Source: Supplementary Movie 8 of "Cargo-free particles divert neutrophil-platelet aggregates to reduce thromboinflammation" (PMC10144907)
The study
The authors inject cargo-free polymer particles into the blood of mice with systemic inflammation caused by bacterial lipopolysaccharide (LPS), then film mesenteric vessels in the anaesthetised animals to study neutrophils and platelets at the vessel wall.

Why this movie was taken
It tests a smaller particle size in vivo. A 3-4-week-old female C57BL/6 mouse received LPS (5 mg/kg, intraperitoneal) and, at the same time ('prevention'), untargeted 500 nm polystyrene particles (10 mg/kg, retro-orbital) coated with isotype control antibody. The exteriorised mesentery was imaged 3 h after LPS (25x oil objective, merged brightfield and fluorescence). Blue: neutrophils (anti-Ly6G Brilliant Violet 421). Red: platelets (anti-GP1b DyLight 649). Green: particles (FITC). Single panel; vessels chosen were about 150 µm wide. The printed clock runs from 0 to 47.263 s over 60 frames, about 0.8 s apart (the methods state 100 ms). Scale bar 10 µm.

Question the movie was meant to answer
In an LPS-inflamed mouse given untargeted nanoparticles, how do neutrophils, platelets and particles behave in the mesenteric vessel, and do they stay in place or move?

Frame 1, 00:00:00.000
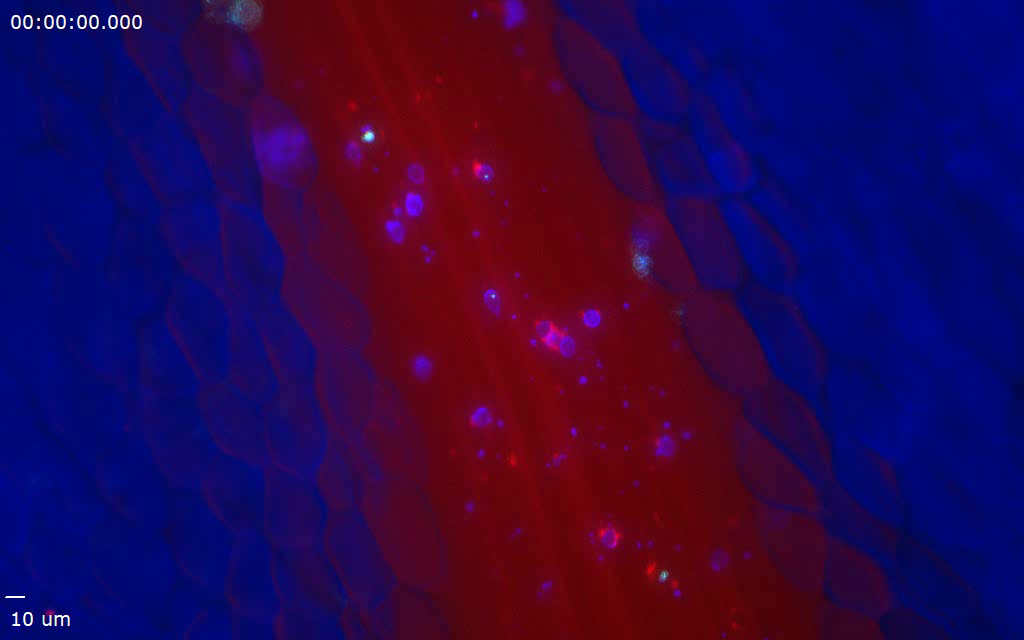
The system is an inflamed mesenteric vessel, about 150 µm wide and flanked by large, close-packed cells that are probably adipocytes. Blood normally carries neutrophils and platelets past a quiet endothelium. LPS is known to make endothelium, chiefly in venules, display P- and E-selectin and then ICAM-1, so neutrophils roll on selectins and arrest through β2 integrins. Activated platelets can bind them, largely through P-selectin and PSGL-1 (PMC5116072). Circulating particles may be taken up by neutrophils, and the experiment asks whether 500 nm particles alter this recruitment.

Three hours after LPS, some fifteen Ly6G-positive neutrophils are scattered across the vessel, sharp enough to be moving far slower than the blood, probably on the wall nearest the objective. GP1b signal fills the lumen with faint lengthwise streaks, as expected of fast-flowing platelets, perhaps with unbound antibody. It concentrates on some neutrophils, most clearly where platelets sit among two or three clustered cells, suggesting neutrophil-platelet aggregates; other neutrophils look bare. Particles are sparse: two neutrophils each carry a single spot, the brightest cluster sits against small Ly6G-positive specks beside another neutrophil, and one spot lies on the wall with no neutrophil body around it. Granular signal at the vessel margins could be particle-laden phagocytes or autofluorescence. Ly6G-positive specks may be neutrophil fragments. One frame cannot separate rolling from firm adhesion.

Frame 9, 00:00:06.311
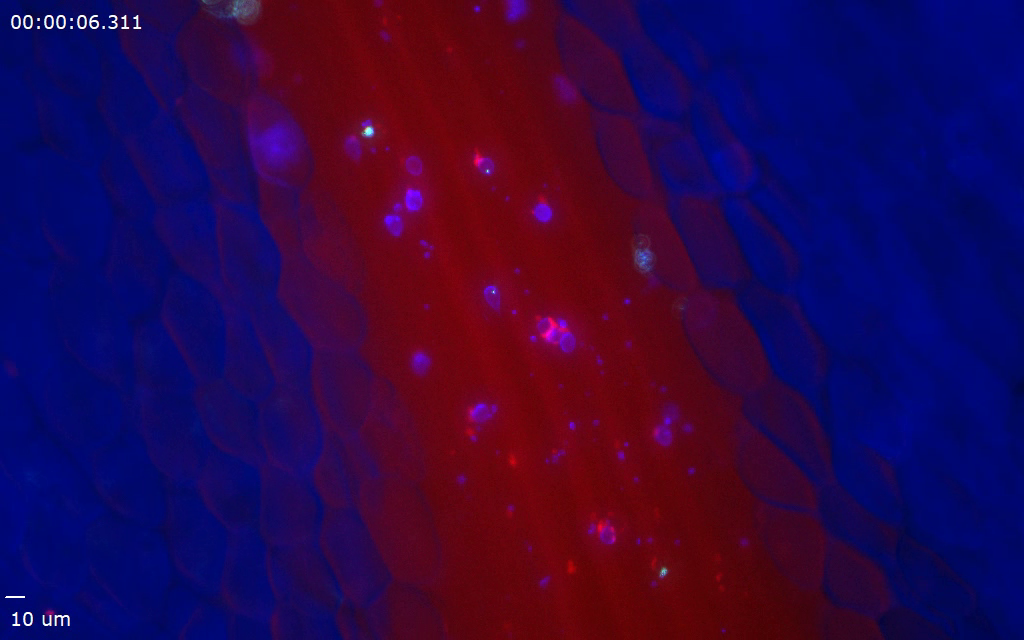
Two modes of neutrophil recruitment now separate: most of these cells are firmly arrested, while a few are rolling. One neutrophil starts beside the platelet-rich cluster and travels along the vessel axis past its neighbours, covering about 55-60 µm in 6.3 s, or roughly 9 µm/s with some unevenness. A second, out-of-focus neutrophil moves the same way along the side wall, somewhat faster. These speeds, far below free flow, fit selectin bonds breaking and reforming, and support a venule; the direction probably matches blood flow. LPS need not be the only cause of rolling: in cremaster venules, surgical exposure alone mobilises P-selectin and starts it (PMC4396399).

The arrested neutrophils keep their places relative to the surrounding tissue, probably held by β2 integrins. The two neutrophils that carry a particle stay put with it still attached or inside, but particle-free cells also hold, so particles do not account for arrest here.

Platelet contacts look more dynamic. The central aggregate keeps its GP1b signal, whereas platelets beside the downstream-rolling cell's path come and go, and those flanking the lone particle spot on the wall have thinned out.

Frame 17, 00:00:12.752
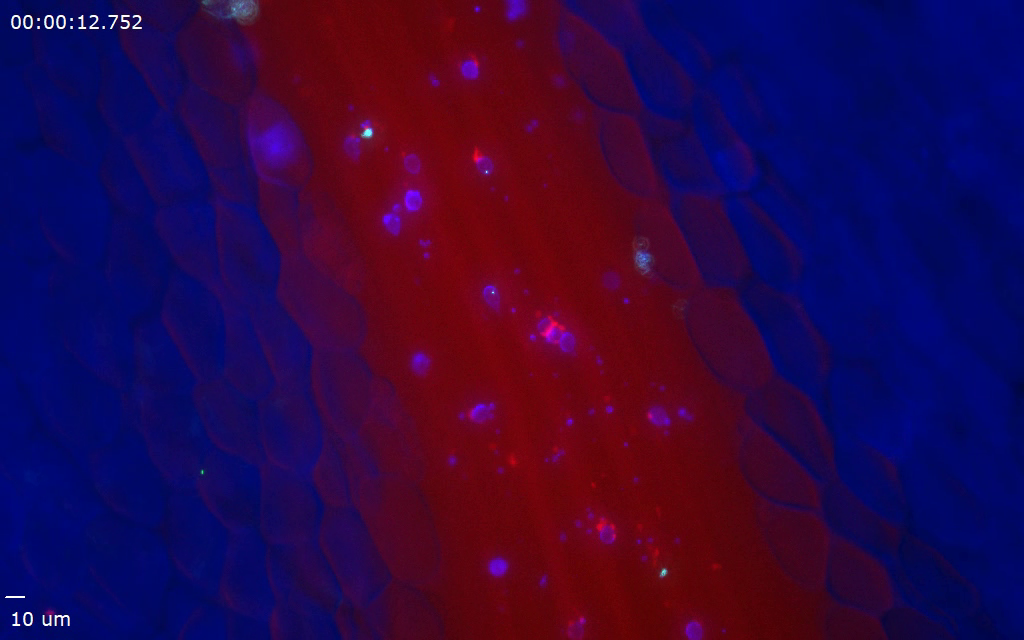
Recruitment now looks like a range of adhesion strengths, with rolling cells streaming past arrested ones. The tracked roller covers about 80 µm in 6.4 s, averaging roughly 13 µm/s, and reaches about 20 µm/s just before it draws level with a particle-bearing arrested neutrophil, then drops to about 11. The two cell bodies stay some 7 µm apart, so the drop is better explained by uneven selectin bonding than by contact. It carries GP1b signal on its downstream edge for much of the way, so platelet attachment alone does not stop a neutrophil.

An out-of-focus neutrophil rolls the same way at about 11 µm/s, and another enters from upstream at about 8 µm/s. The neutrophil it left near the side wall creeps about 10 µm, suggesting slow rolling, which in other venules involves partly activated β2 integrins. Some Ly6G-positive specks also travel at roller-like speeds, as wall-tethered fragments might.

The central neutrophil-platelet aggregate and the particle-bearing neutrophils hold their positions; no particle visibly detaches from these cells.

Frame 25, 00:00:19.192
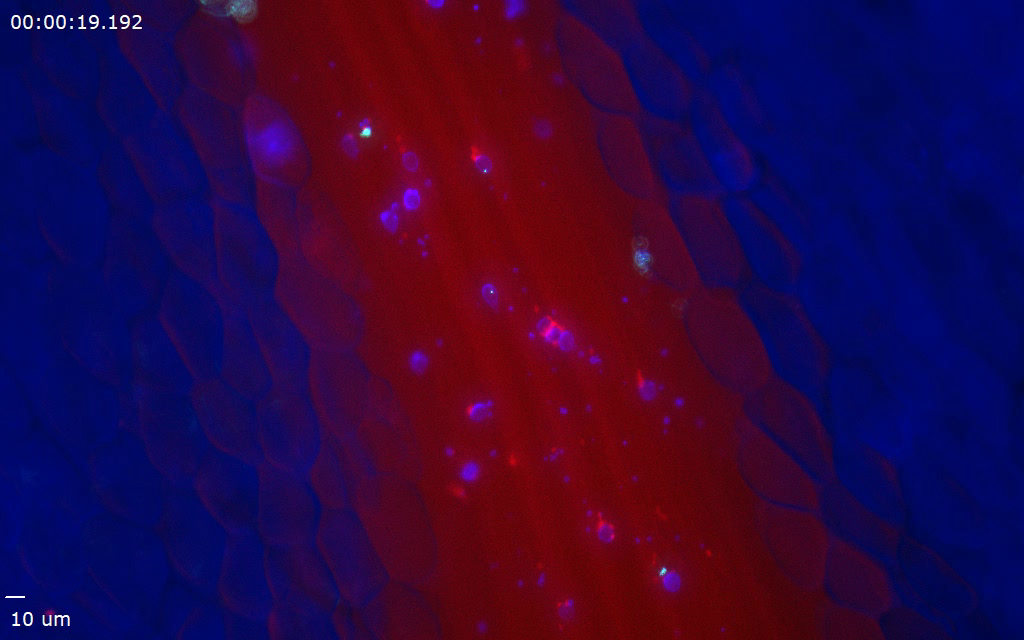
Single neutrophils now show changing adhesion strength. One roller covers about 50 µm in 6.4 s, averaging 8 µm/s but ranging from roughly 4 to 13 µm/s, as expected when few selectin bonds carry the load. A GP1b-positive patch follows 10-15 µm behind it, matching its pace; this may be a platelet on a membrane tether, a structure known in rolling neutrophils, though no tether is resolved.

Another roller slows from about 7 to 2 µm/s as it comes alongside a stationary particle spot. Contact could brake it, but so could strengthening integrin bonds. Conversely, the side-wall neutrophil creeps, then speeds up to about 4 µm/s while GP1b signal grows on its downstream edge, so gaining platelets does not anchor it.

The earlier tracked roller slows to about 6 µm/s as it leaves downstream, and the out-of-focus one continues at about 13 µm/s. The central aggregate and the particles on arrested neutrophils stay put.

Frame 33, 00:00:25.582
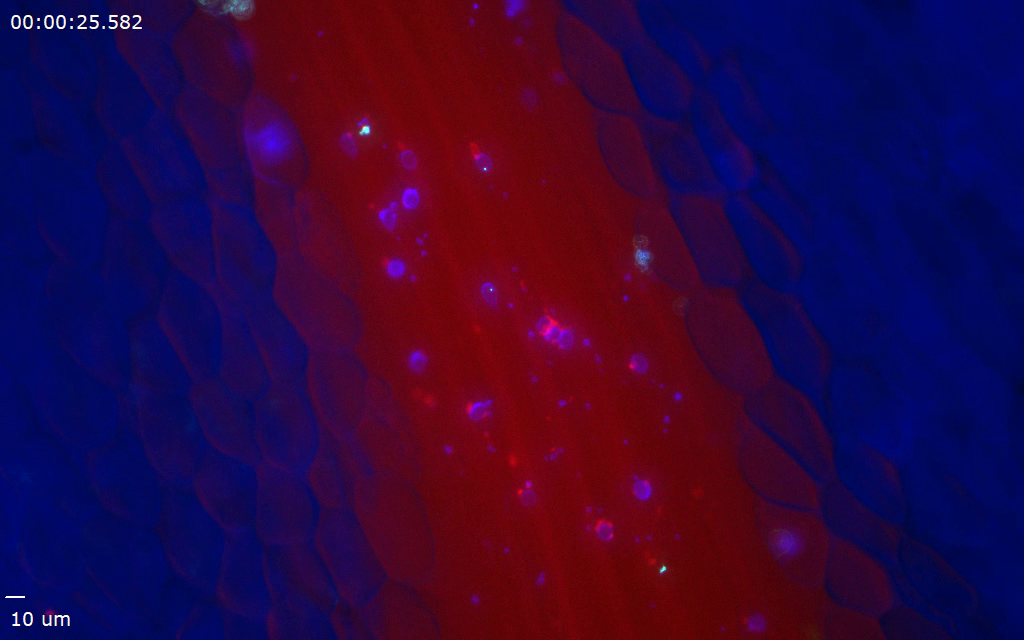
Neutrophil adhesion now strengthens and weakens within seconds. The roller beside the particle spot advances at only about 3 µm/s for 2.4 s while overlapping it, then breaks free and rolls on at roughly 10-15 µm/s. The particle stays behind, probably held by the wall or another cell, so this brief contact ended without uptake or lasting arrest.

Another roller accelerates to about 17 µm/s on average, peaking above 30 as it nears an arrested neutrophil, then slows after passing without dislodging it. Its trailing GP1b patch falls to about 65-70 µm behind, so the earlier tether idea loses support: they separated or were never linked.

A GP1b-bearing neutrophil alternates between about 15 and 3 µm/s, fitting selectin bonds that repeatedly catch and fail. The side-wall neutrophil slows to 1-2 µm/s as its GP1b patch shrinks, again uncoupling platelet cover from braking. The central aggregate and particle-bearing arrested neutrophils hold firm.

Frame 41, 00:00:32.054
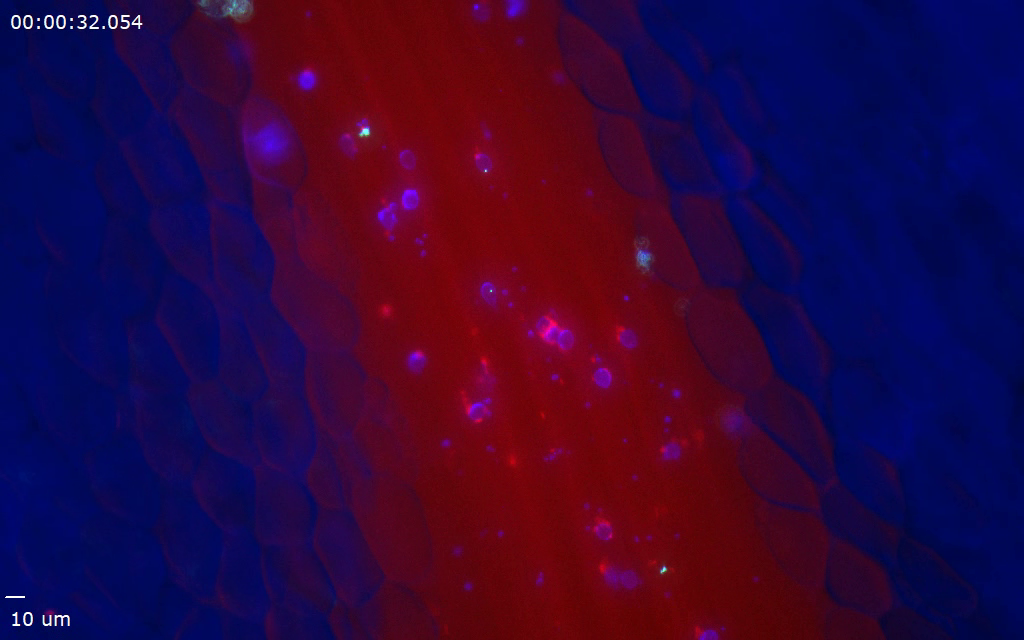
Rolling neutrophils keep switching between weak and strong braking. A GP1b-bearing neutrophil upstream lingers at about 2 µm/s for four seconds, then surges at 20-30 µm/s past an arrested neutrophil, still carrying its platelet signal. Another roller does the reverse, falling from about 15 to 2 µm/s some 28 µm short of the central aggregate. That distance argues against direct contact with the aggregate as the brake; locally dense endothelial selectin or newly engaged β2 integrins are likelier, though lasting arrest is unproven.

The lead roller jumps past an arrested pair at about 36 µm/s, slows to 10-14 beside an arrested neutrophil next to the brightest particle cluster, then continues without visibly taking particles. Its former trailing GP1b patch is now about 125 µm behind and travels past another arrested neutrophil on its own, so the tether idea can be dropped.

Not every cell with particle-channel signal is fixed: an out-of-focus Ly6G-positive cell rolls along the side wall at about 10 µm/s with granular signal in that channel. It may hold particles, or its granules may autofluoresce.

The side-wall neutrophil creeps at about 2 µm/s, new rollers arrive from upstream, and the central aggregate and the two single-particle neutrophils stay fixed.

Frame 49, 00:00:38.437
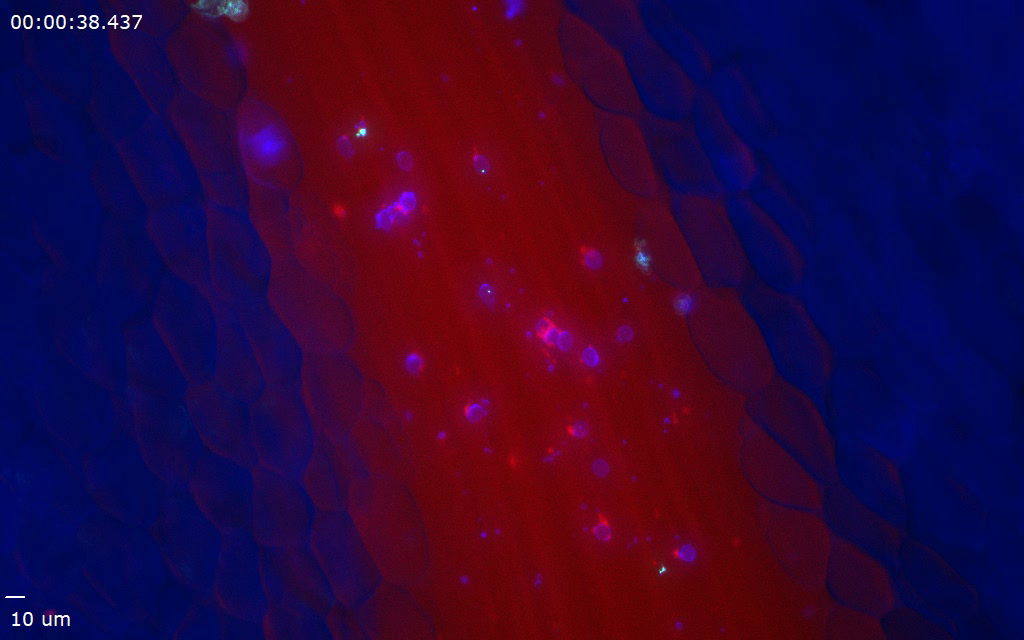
Local features of the wall now seem to set where neutrophils brake. A GP1b-bearing roller lingers at about 3-4 µm/s beside the central aggregate, then accelerates to roughly 20 µm/s with its platelet signal still attached. The neutrophil behind it arrives at 10-20 µm/s and slows to about 5 at almost the same spot, even as its own GP1b signal fades. This repeat favours a patch of dense endothelial selectin.

Arrested neutrophils may also capture cells. The other GP1b-bearing roller travels at about 20 µm/s, then nearly stops against an upstream-facing arrested pair, bringing GP1b signal between them. PSGL-1 binding to neutrophil L-selectin or platelet P-selectin could do this, but overlap does not prove bonding.

The slow roller creeps at 2 µm/s almost to the central aggregate. The out-of-focus neutrophil slows from 18 to 4 µm/s as it overlaps a faint granular body at the margin. It already carried granular particle-channel signal before reaching that body, so the overlap does not show a transfer. The two single-particle neutrophils in the lumen stay fixed.

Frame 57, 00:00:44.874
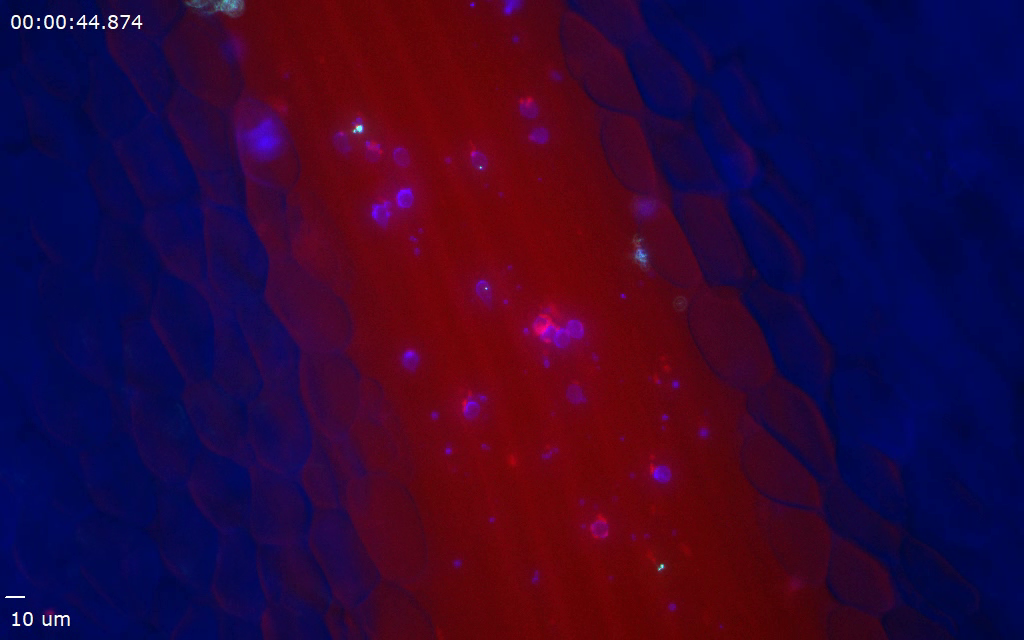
Neutrophil contacts now prove reversible in some places and longer-lasting in others. A GP1b-bearing neutrophil from upstream shoots in at about 35 µm/s and docks on the central aggregate for two successive frames, about 0.8 s apart, then is gone by the next: a capture that failed. Conversely, the slow roller creeps about 15 µm until it abuts the same aggregate, then barely advances, possibly through neutrophil-neutrophil PSGL-1-L-selectin bonds or its own integrins.

The GP1b-bearing roller caught against the arrested pair pulls away within about 2.5 s with its GP1b signal, so any bridge was weak. It then slows to about 1 µm/s or less among arrested neutrophils downstream, the closest thing so far to a roller arresting.

Blood also supplies briefer visitors: a neutrophil with a GP1b cap shows in only two frames, moving about 10 µm/s. Past the aggregate, a bare roller at 11-25 µm/s gains on a GP1b-bearing one, which slows from about 20 to 5. The lone GP1b patch rolls on at about 10 µm/s, perhaps a platelet clump.

The out-of-focus neutrophil passes the brighter granular body with its particle-channel signal unchanged. The single-particle neutrophils stay arrested.

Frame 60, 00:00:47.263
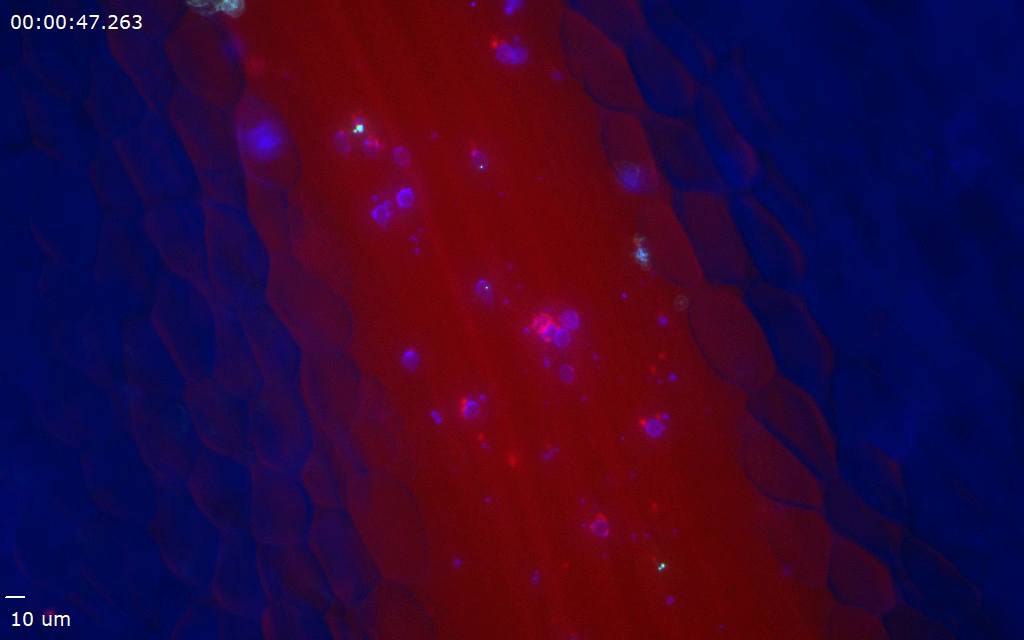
Neutrophils now meet each other while still rolling, and one stops rolling. The bare roller catches the GP1b-bearing one as it slows beyond the aggregate, and the two advance together at about 10 µm/s, then 30, with platelet signal at the leading edge. They may be held by PSGL-1 binding to L-selectin or platelet P-selectin, though less than two seconds of contact does not prove a bond.

The roller that escaped the arrested pair now creeps at under 1 µm/s, GP1b still attached, among arrested neutrophils about 8 µm from the brightest particle cluster. This looks like selectin rolling giving way to integrin-held arrest, though only a few seconds are seen and its neighbours include particle-free cells.

The slow roller at the central aggregate was only delayed: it slides along its neighbour at 1-3 µm/s. Behind it another neutrophil slows from about 8 to 4 µm/s some 20 µm short of the aggregate, again favouring a local wall patch. The out-of-focus neutrophil continues at about 7 µm/s, still with its granular particle-channel signal.

Across 47 s, the two single-particle neutrophils and the central aggregate stayed in place, while many particle-free neutrophils, that marginal cell and some platelet patches moved. Without a matched particle-free vessel, this cannot show that particles altered recruitment.

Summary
LPS-inflamed endothelium is known to slow neutrophils with selectins and arrest them through β2 integrins. This mesenteric vessel, probably a venule, shows both states. From 0 to 47 s, a set of Ly6G-positive neutrophils holds position, including a central neutrophil-platelet aggregate and two cells each carrying a single particle spot. Others roll past in one direction, presumably with flow, at about 2-35 µm/s.

Rolling is unsteady, as expected when few bonds carry the load. One neutrophil slows to 3 µm/s over a stationary particle spot around 19-25 s, then breaks free. From about 32 s, several slow near the central aggregate; one docks there for about a second near 40 s and is lost, another abuts it by 45 s and still slides along it at 47 s. A GP1b-bearing roller is caught briefly by an arrested pair near 38 s, leaves, and by 45-47 s has almost stopped downstream. Two rollers meet and travel together at the end.

Platelets ride on both rolling and arrested neutrophils, and some GP1b patches move alone, so platelet contact does not by itself stop a cell.

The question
They do both: some cells stay while others move. The aggregate and the two single-particle neutrophils stay throughout (compare 0, 25.582 and 47.263 s), as do a bright particle cluster and a lone spot on the wall. Most moving neutrophils lack particle signal, and many carry GP1b (12.752 and 38.437 s). The exception is an out-of-focus cell rolling along the side wall from about 24 s with granular particle-channel signal, either particles or autofluorescence. No transfer to a roller is seen. Fast free particles could be missed at 0.8 s spacing.

In the study's no-LPS movie, neutrophils also stream past, but none holds for 4 s and few carry GP1b; in its LPS-only movie, most are arrested with platelets. So arrest and platelet cover track LPS, while rolling alone may come from exposing the tissue, as in cremaster (PMC4396399). One vessel per condition cannot show whether particles reduce or promote adhesion or aggregates, and the movie cannot prove uptake.

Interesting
GP1b signal sits 2-5 µm downstream of the centre on many neutrophils, rolling or arrested (12.752 and 38.437 s). On one roller the offset is similar at 3 and 20 µm/s, which argues against delayed channel capture. Platelets may bind a PSGL-1-rich pole, since PSGL-1 caps form on activated neutrophils (PMC2671458), or shelter in the wake. Moderate confidence. Simultaneous imaging with PSGL-1 labelling and P-selectin blockade would test this.

Neutrophils repeatedly slow near the central aggregate, sometimes 20-28 µm before reaching it. This could mark a selectin-rich patch of endothelium or locally disturbed flow. Low to moderate confidence, from a few cells. Mapping many tracks against E- and P-selectin staining and local flow, then blocking each selectin, would separate these.

Small Ly6G-positive specks lie along the wall, and some travel at rolling speed. They may be pieces of the membrane tethers that rolling neutrophils form (PMC4928115), or antibody clumps. Low confidence on identity; their shedding was not seen. Faster imaging with a genetic neutrophil membrane reporter and isotype antibody would test this.

